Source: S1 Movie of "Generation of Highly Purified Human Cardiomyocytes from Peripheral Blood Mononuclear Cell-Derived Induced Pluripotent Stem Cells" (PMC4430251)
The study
The authors reprogram T cells from human peripheral blood (one female donor) into induced pluripotent stem (iPS) cells with retroviral OCT3/4, SOX2, KLF4 and c-MYC. They then apply a directed differentiation protocol aimed at heart muscle cells, and test ways of purifying them.

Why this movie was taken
It documents the suspension cultures during differentiation. iPS cells form floating aggregates in ultra-low attachment flasks, receive activin A, BMP-4 and bFGF on days 3 to 7, and are then kept without these factors. The movie shows aggregates on day 39 after the start of differentiation, without metabolic selection (no glucose-free lactate medium step). Single grey-scale panel that looks like transmitted light; no fluorescent marker is mentioned. The rounded grey bodies are the aggregates. 181 frames; the frame interval and the iPS line are not stated, and no clock is printed. Scale bar 200 µm (lower right).

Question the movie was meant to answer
What, if anything, do the aggregates do over time at this stage, and is it the same in all of them?

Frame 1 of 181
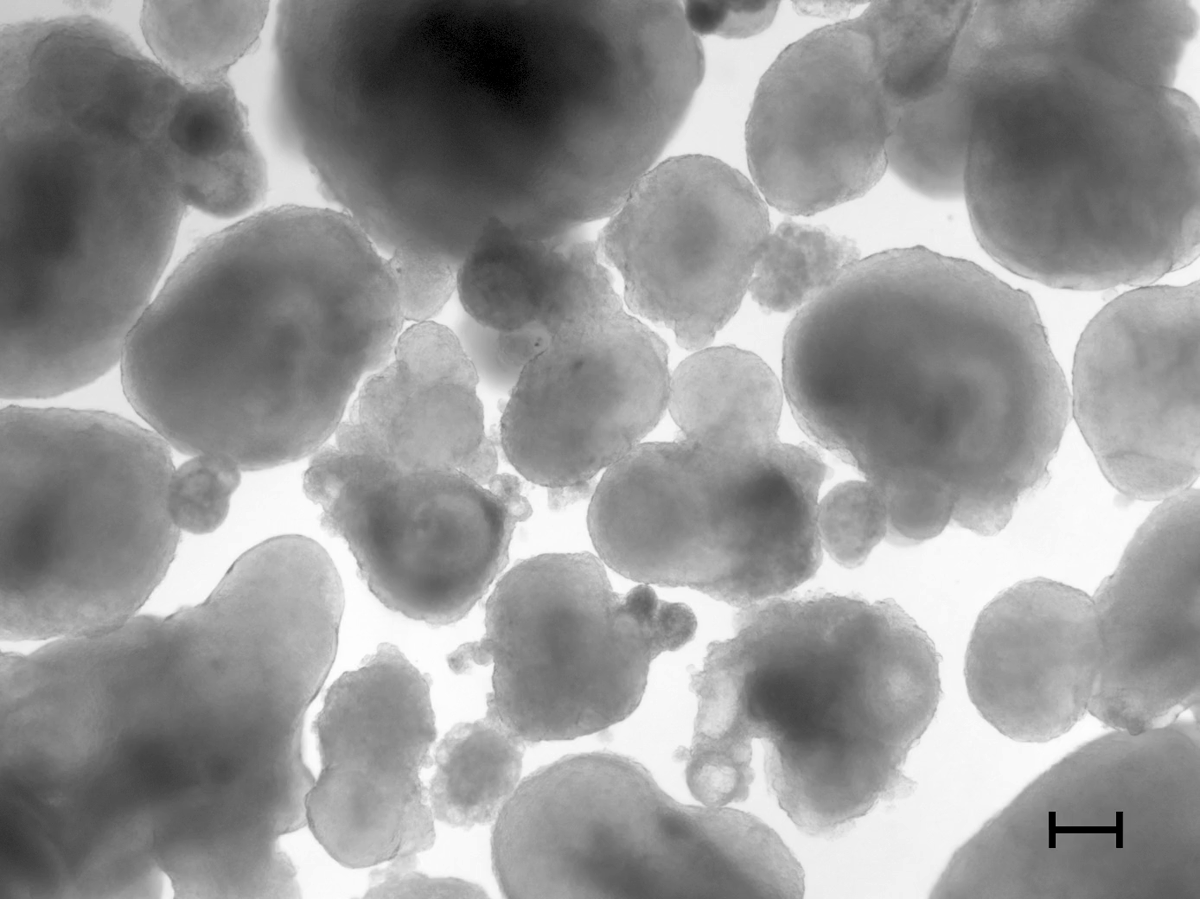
These floating aggregates are small tissues grown from T-cell-derived iPS cells, 39 days into a protocol meant to turn them toward heart muscle. Activin A, BMP-4 and bFGF, given on days 3 to 7, are known to push pluripotent cells toward mesoderm, and part of that mesoderm can become cardiomyocytes. In other iPS cultures, such cells depolarise spontaneously; calcium enters and is released from internal stores, sarcomeres shorten, and gap junctions spread the excitation, so a whole aggregate can twitch rhythmically without nerves. Because no lactate step has removed other lineages, each aggregate may mix muscle with non-muscle cells, and the movie can test which ones contract, how regularly, and whether they do so together.

For now the population is clearly heterogeneous. Some bodies are only about 200 µm across, others exceed 1 mm; some have smooth, continuous margins, while others are ragged, with loose buds. Lobed and conjoined outlines suggest that aggregates have fused or adhered, and the pale, ringed interiors of a few are probably fluid-filled cysts. The dark centres mostly reflect thick tissue blocking light, though poorly oxygenated, dying cores are possible. Shape alone cannot identify cardiomyocytes, and a single frame cannot show contraction.

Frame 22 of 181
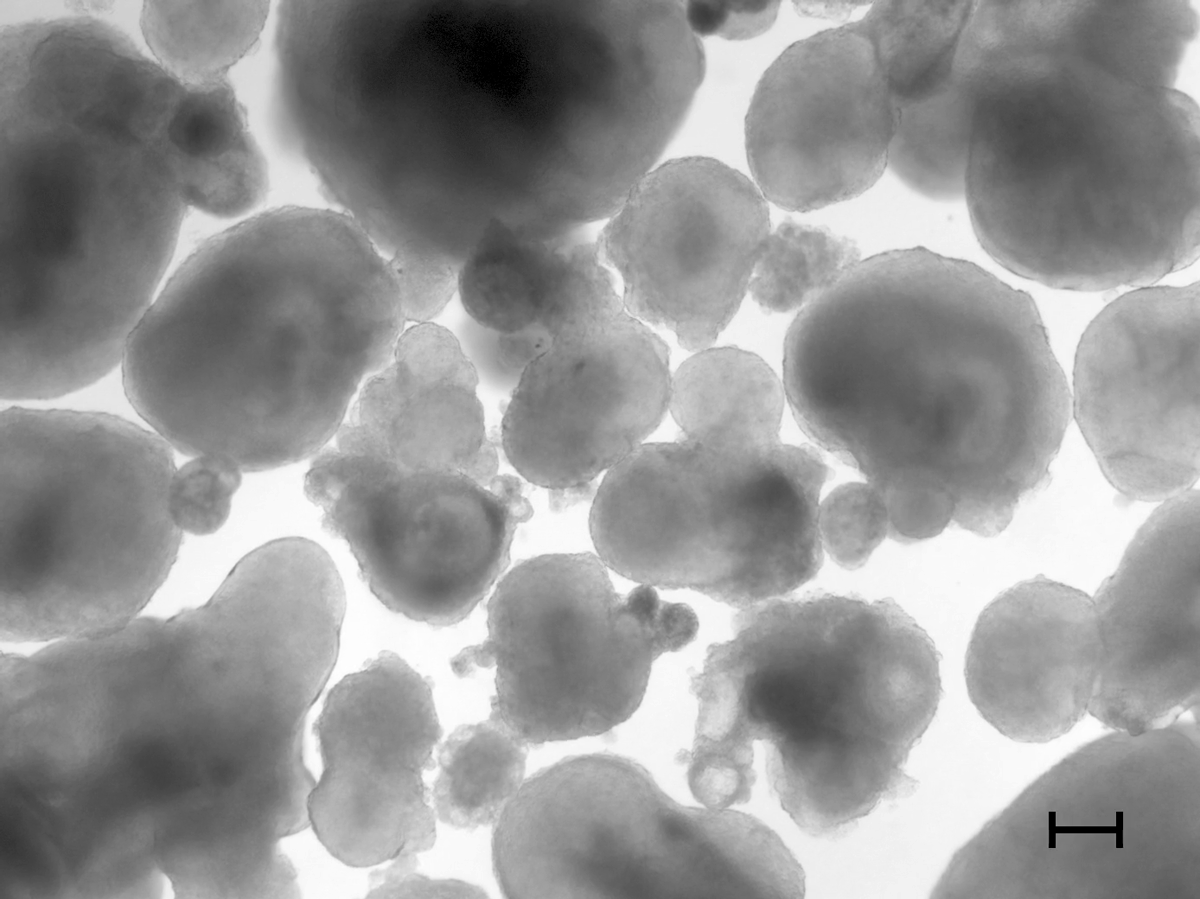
Several aggregates beat in this interval, each at its own moment. The movie opens with two already contracted. The small two-lobed aggregate beside the large lobed mass and the oval aggregate in the upper cluster both start taller and narrower, then become shorter and broader and stay so: the oval one by about frame 4, the two-lobed one by about frame 6, losing nearly 20 µm in length. Because the tall shape ends quickly and the short shape lasts, the tall one is probably the contracted state, with cardiomyocytes running round the body squeezing it lengthwise.

The central fused aggregate twitches at frames 2 to 4, its oval lobe pulled about 10 µm toward the pale lobe, and is at rest by frame 6. Its smooth oval neighbour, capped by a dark body, contracts at about 4 to 7. The round aggregate beside the largest dense one and the pale lobed aggregate joined to the ring-like one contract at about 17 to 22. Such quick deformation and return, staggered between touching bodies, is hard to explain by drift or rolling, and suggests separate muscle pacemakers with no electrical link. The largest dense bodies and the ring-like aggregate keep their shape, apart from slow shared drift; they may contain little muscle, or be between beats.

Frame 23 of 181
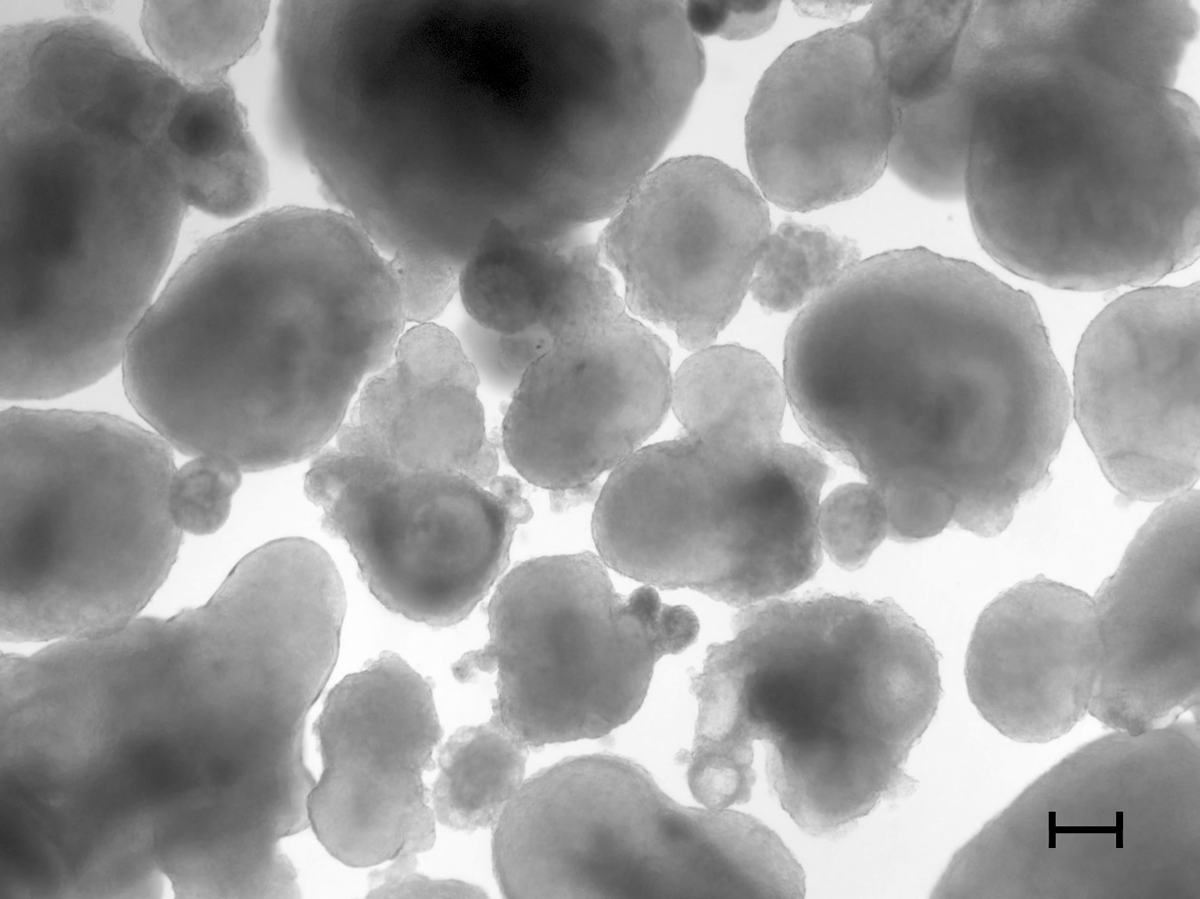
The central fused aggregate, made of a pale round lobe, an oval lobe and a denser lobe, contracts again, 21 frames after its first twitch, and tightens within one frame. The oval lobe's free end draws inward by roughly 10 µm, its upper shoulder rises toward the pale lobe, and the notch between them sharpens. The oval lobe deforms most; the pale lobe is pushed outward by almost as far but changes shape little, so it is probably carried passively by muscle in the oval lobe, acting through shared cell contacts. A repeat of the same movement argues against rolling.

Two other bodies are tightening at the same time. The nearby aggregate with small dark buds began to shift and shorten at frame 22 and continues here, and a bud on the edge of the large aggregate with the curved inner band also contracts. They start about a frame earlier, which could be chance or a mechanical nudge; one coincidence does not show electrical coupling.

The small two-lobed aggregate and the oval one in the upper cluster stay relaxed, as expected if each aggregate has its own pacemaker.

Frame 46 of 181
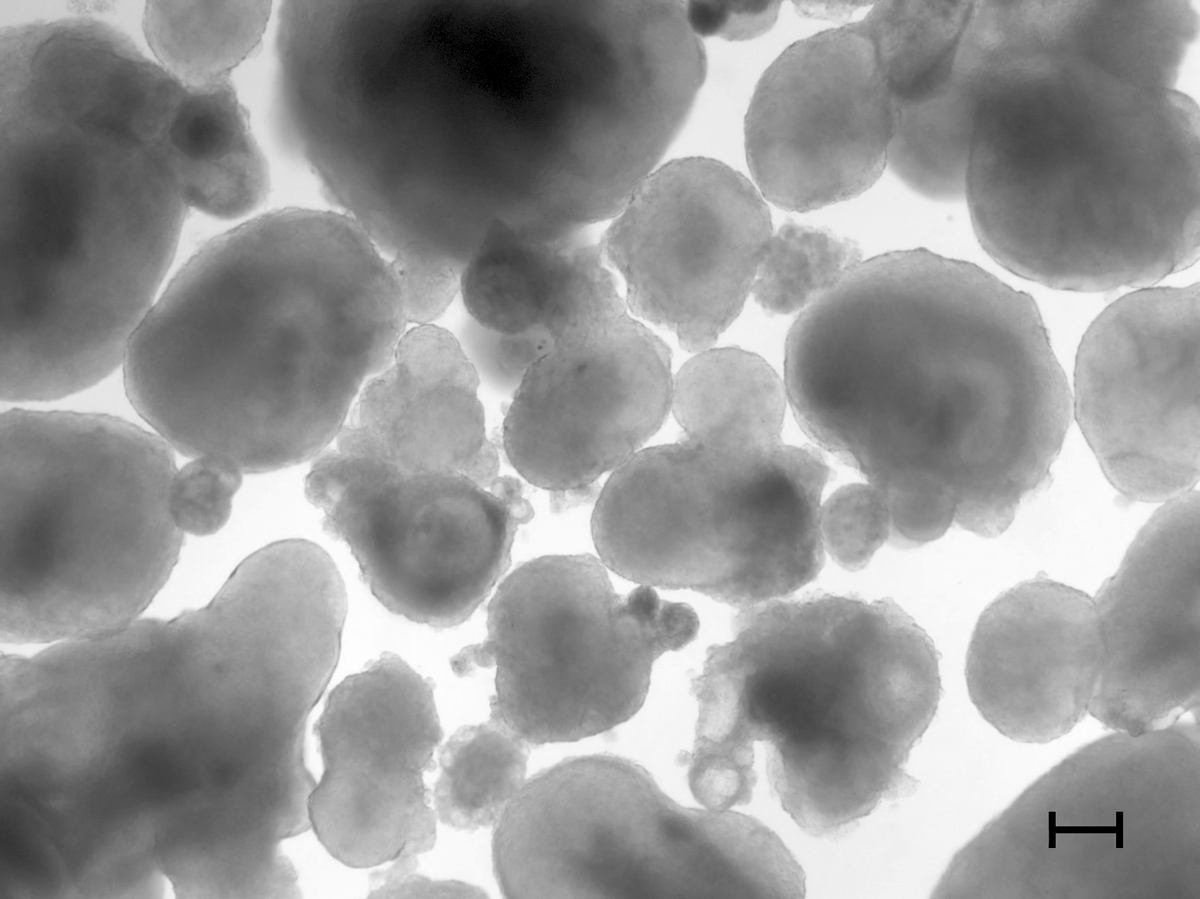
The central fused aggregate relaxes and then beats again, so it now shows a rhythm. The oval lobe's free end moves back outward and its upper shoulder drops by about frame 27; the lobe rests until about frame 42, tightens at 43 to 45, and is still letting go at frame 46. Three beats, 21 frames apart each time, point to a regular pacemaker within it. Presumably each beat is a calcium rise that shortens sarcomeres, followed by calcium removal and elastic recoil of the joined tissue.

Other aggregates beat in between, at different moments. The one with small dark buds finishes its contraction by about 27, the smooth oval neighbour of the central aggregate contracts at 31 to 34, and the oval one in the upper cluster becomes taller and narrower again at 37 to 41. A pale round aggregate at the edge of the group and the dark-spotted bud it touches contract almost together at about 32 to 36, so these two may be electrically joined, or one may pull the other.

The small two-lobed aggregate stays relaxed, and the large dense bodies and the ring-like one show only slow drift of a few micrometres.

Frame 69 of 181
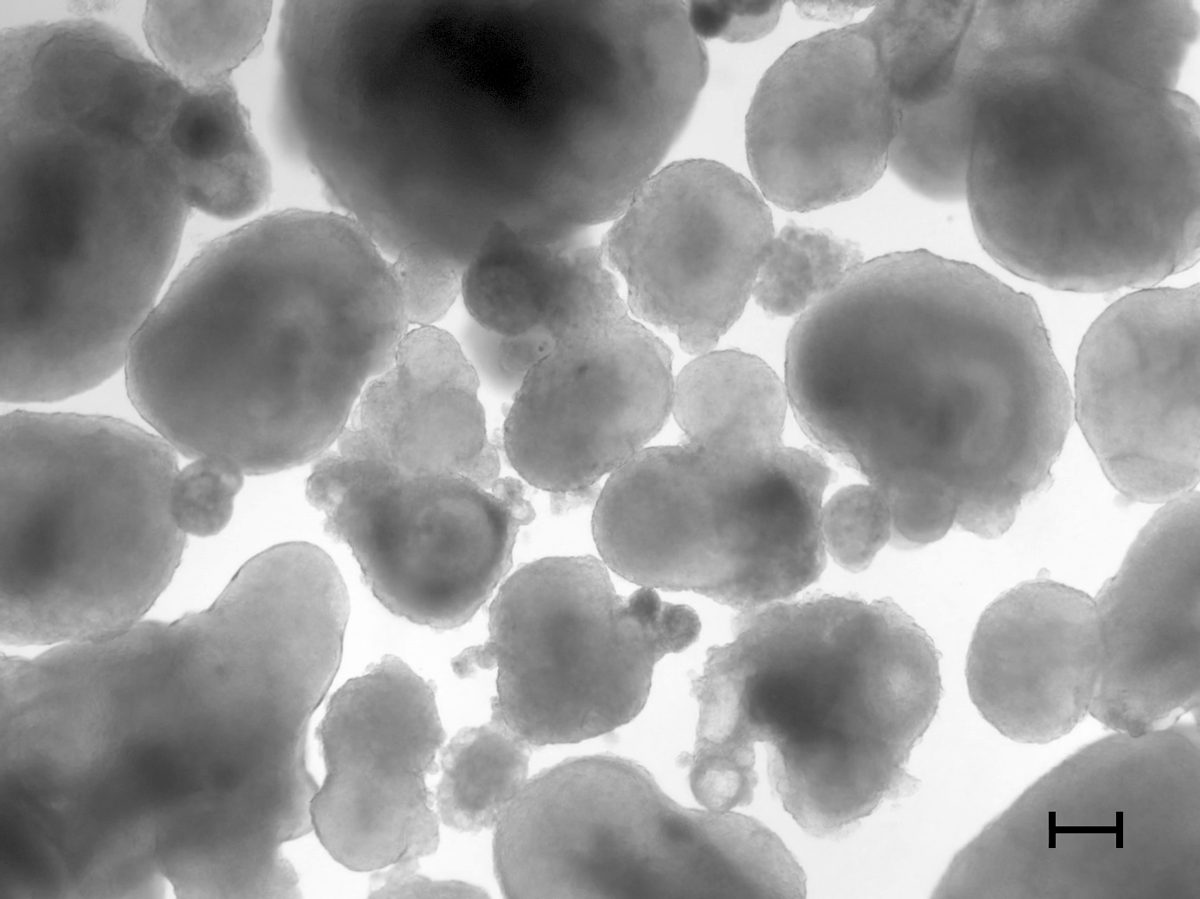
The aggregates beat in a crowded burst through the middle of this interval, though most are at rest at both its ends. The budded aggregate contracts at about frames 52 to 56, and the bud on the large aggregate with the curved inner band at about 53. The small two-lobed aggregate then contracts at 56 to 61, becoming nearly 20 µm longer while its upper lobe narrows by about 10 µm, and relaxes by 63. This full cycle makes muscle contraction far more likely than rolling. The round aggregate beside the largest dense one and the smooth oval neighbour of the central aggregate contract within the same few frames. The pale lobed aggregate follows at 63 to 67 and the central fused one at 65 to 67, keeping its interval of about 22 frames.

The largest dense aggregate also stirs once, at about 58 to 61: its blurred flank moves outward by roughly 10 µm and returns. It may contain some muscle, or a hidden or touching body may be pushing it.

The contraction of the two-lobed aggregate lasts about six frames against about three in the central one, so pacing and twitch length both differ between aggregates. The ring-like body and the other large ones do not deform, which fits little coupled muscle but does not prove it.

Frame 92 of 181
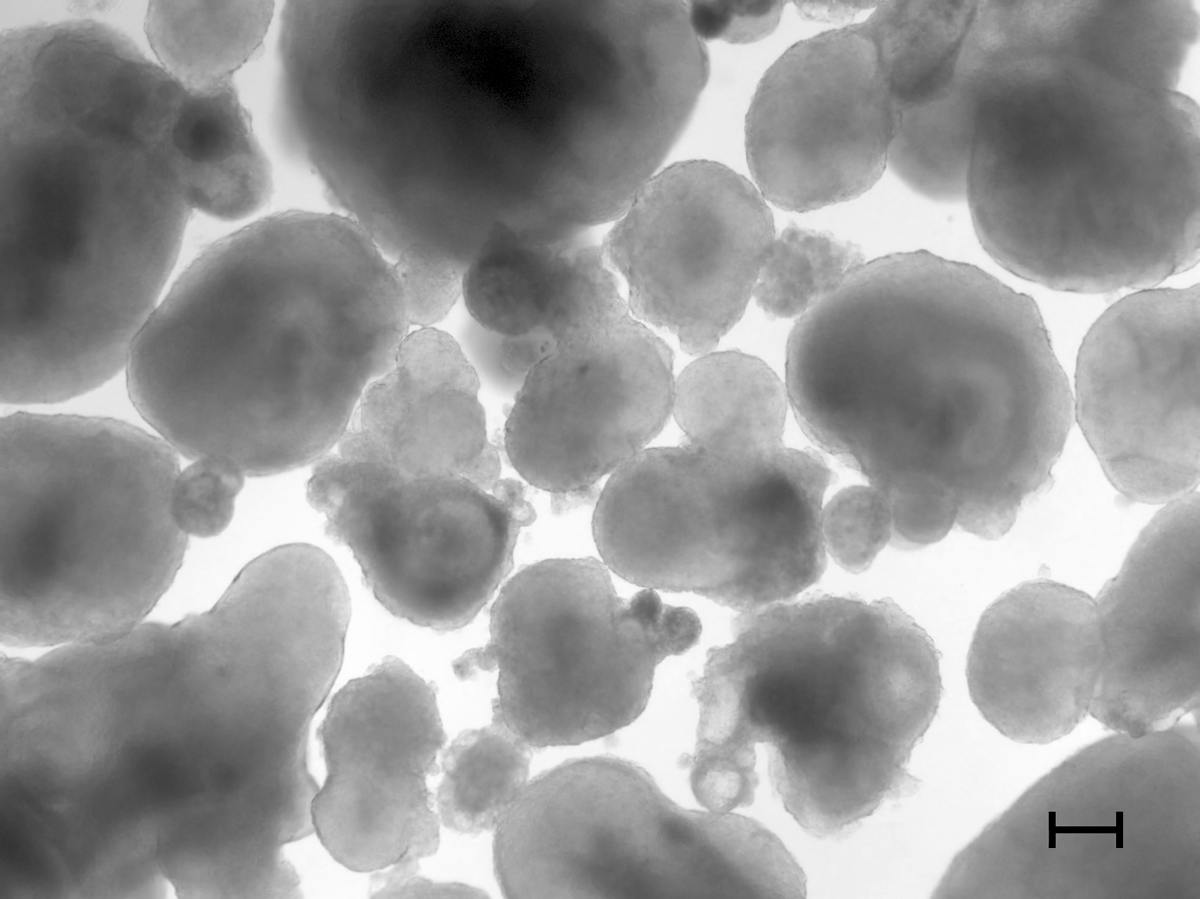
The culture has a lull and then another cluster of beats. Apart from a small pale body wedged between two large dense aggregates, which twitches at about frame 72, little contracts until frame 80. The oval aggregate in the upper cluster then becomes taller and narrower at 81 to 85, 45 frames after its last contraction, followed by the budded aggregate at 84 to 87 and the bud on the large aggregate with the curved inner band at about 84.

The smooth oval neighbour, the central fused aggregate, and the pale edge aggregate with its dark-spotted bud all contract at about 87 to 91. The central and smooth oval aggregates touch, yet they were about five frames apart in the previous round, so this overlap probably comes from two independent rhythms crossing. The edge pair, by contrast, again contracts together, which strengthens the case that it is coupled, electrically or by traction.

Both the central aggregate and the oval upper one are relaxed by frame 92. The small two-lobed aggregate rests throughout, consistent with a slower pacemaker. The ring-like and other large dense bodies still only drift.

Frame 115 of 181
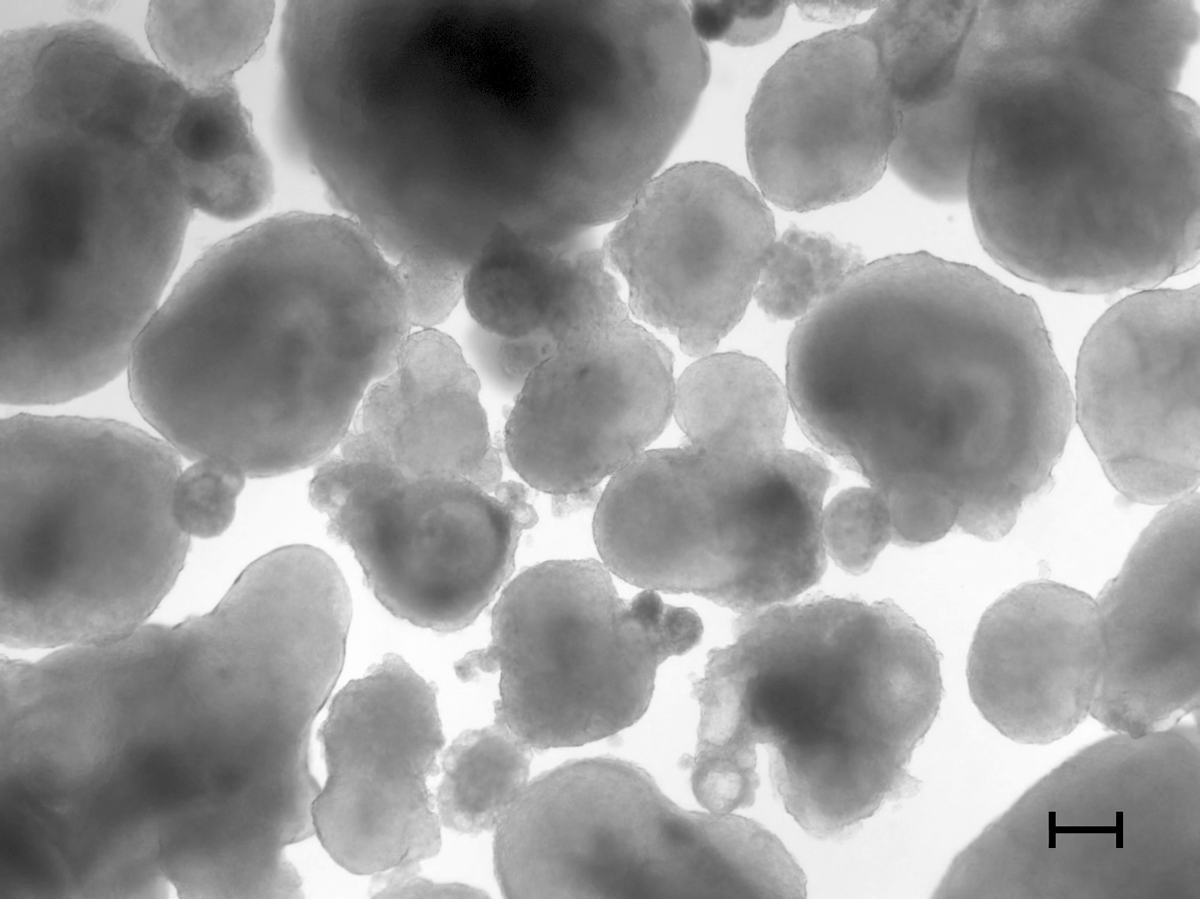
Two beats open this interval, a pause follows, and several begin as it ends. The round aggregate beside the largest dense one contracts at 94 to 98 and the small pale wedged body at about 97. From about 100 to 110 almost every visible aggregate is relaxed together, probably because slow independent rhythms happen to leave a gap.

The central fused aggregate then contracts at 112 to 114, about 24 frames after its previous beat. Its earlier intervals were 21 to 22, so its pacemaker is slowing slightly. The pale lobed aggregate joined to the ring-like one deforms by about 3% and moves about 6 µm, and is still contracting at frame 115. Its ring-like partner shifts by only about 1 µm without changing shape, so it is probably carried along. The bud on the large aggregate with the curved inner band is contracted at 115, and the small two-lobed aggregate has just begun to lengthen, about 60 frames after its last beat.

The oval aggregate in the upper cluster is at rest at frame 115. The large smooth aggregate does not deform, so its small shift looks passive.

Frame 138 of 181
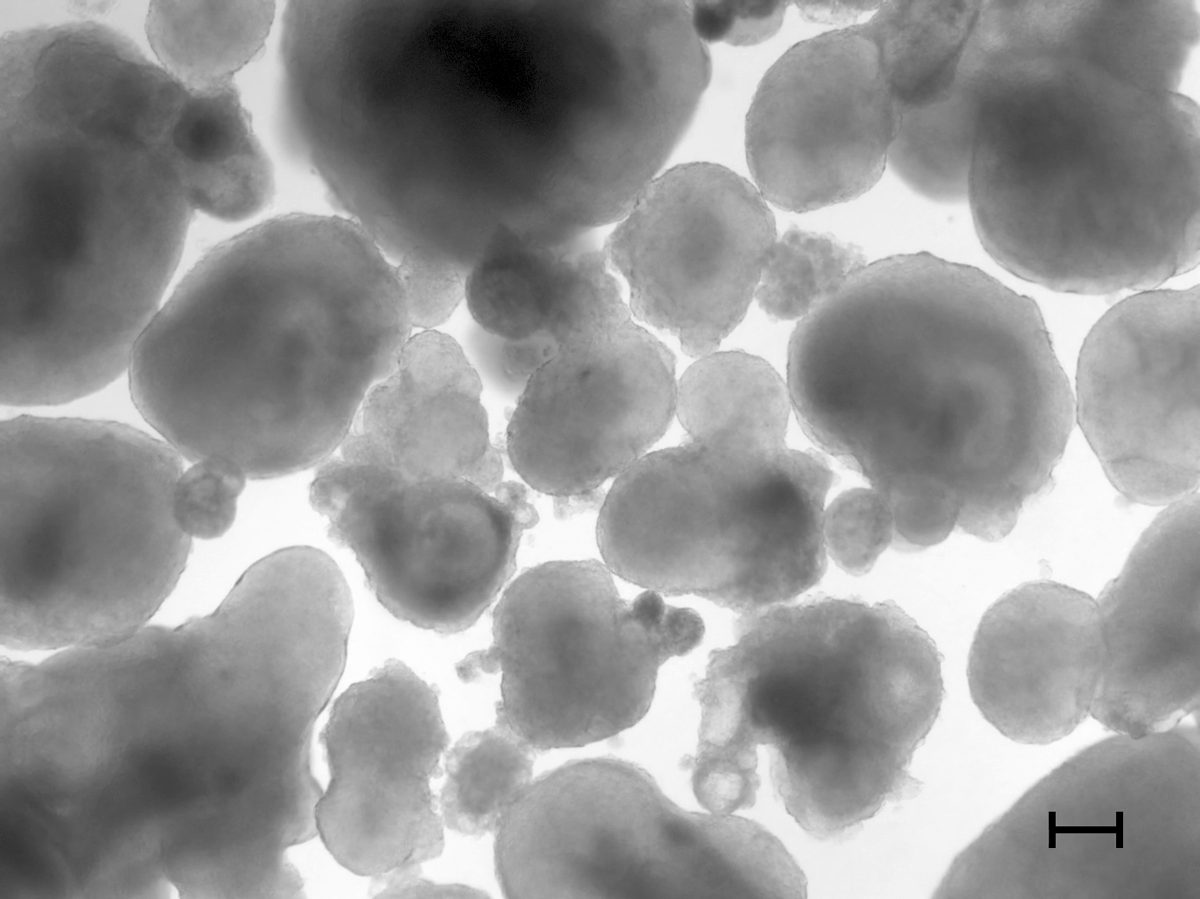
The small two-lobed aggregate completes a second full cycle seen from onset to release. It lengthens by nearly 20 µm and narrows, holds that shape until about frame 121, and is short and broad again by frame 124; at 138 it is at rest. A repeat of the same shape change about 60 frames after the last makes a slow, prolonged muscle contraction the likely cause. The budded aggregate and the smooth oval neighbour of the central one contract during the same plateau, at about 117 to 121, and the small pale wedged body at about 124.

The oval aggregate in the upper cluster becomes taller and narrower at 132 to 137, and is mostly relaxed at 138. Its last interval was 45 frames and this one is about 51, so it too is slowing.

The central fused aggregate has just contracted at frame 138, 26 frames after its previous beat. Its oval lobe is drawn in by roughly 10 µm, its contour is rounder, and the notch beside the pale lobe is sharper. Since bodies that beat out of step are slowing together, a change in their shared surroundings, such as cooling on the microscope, is a plausible cause; beating of human iPS-derived cardiomyocytes does quicken as temperature rises (PMC10098744). Temperature was not recorded here. The ring-like and large dense neighbours barely deform.

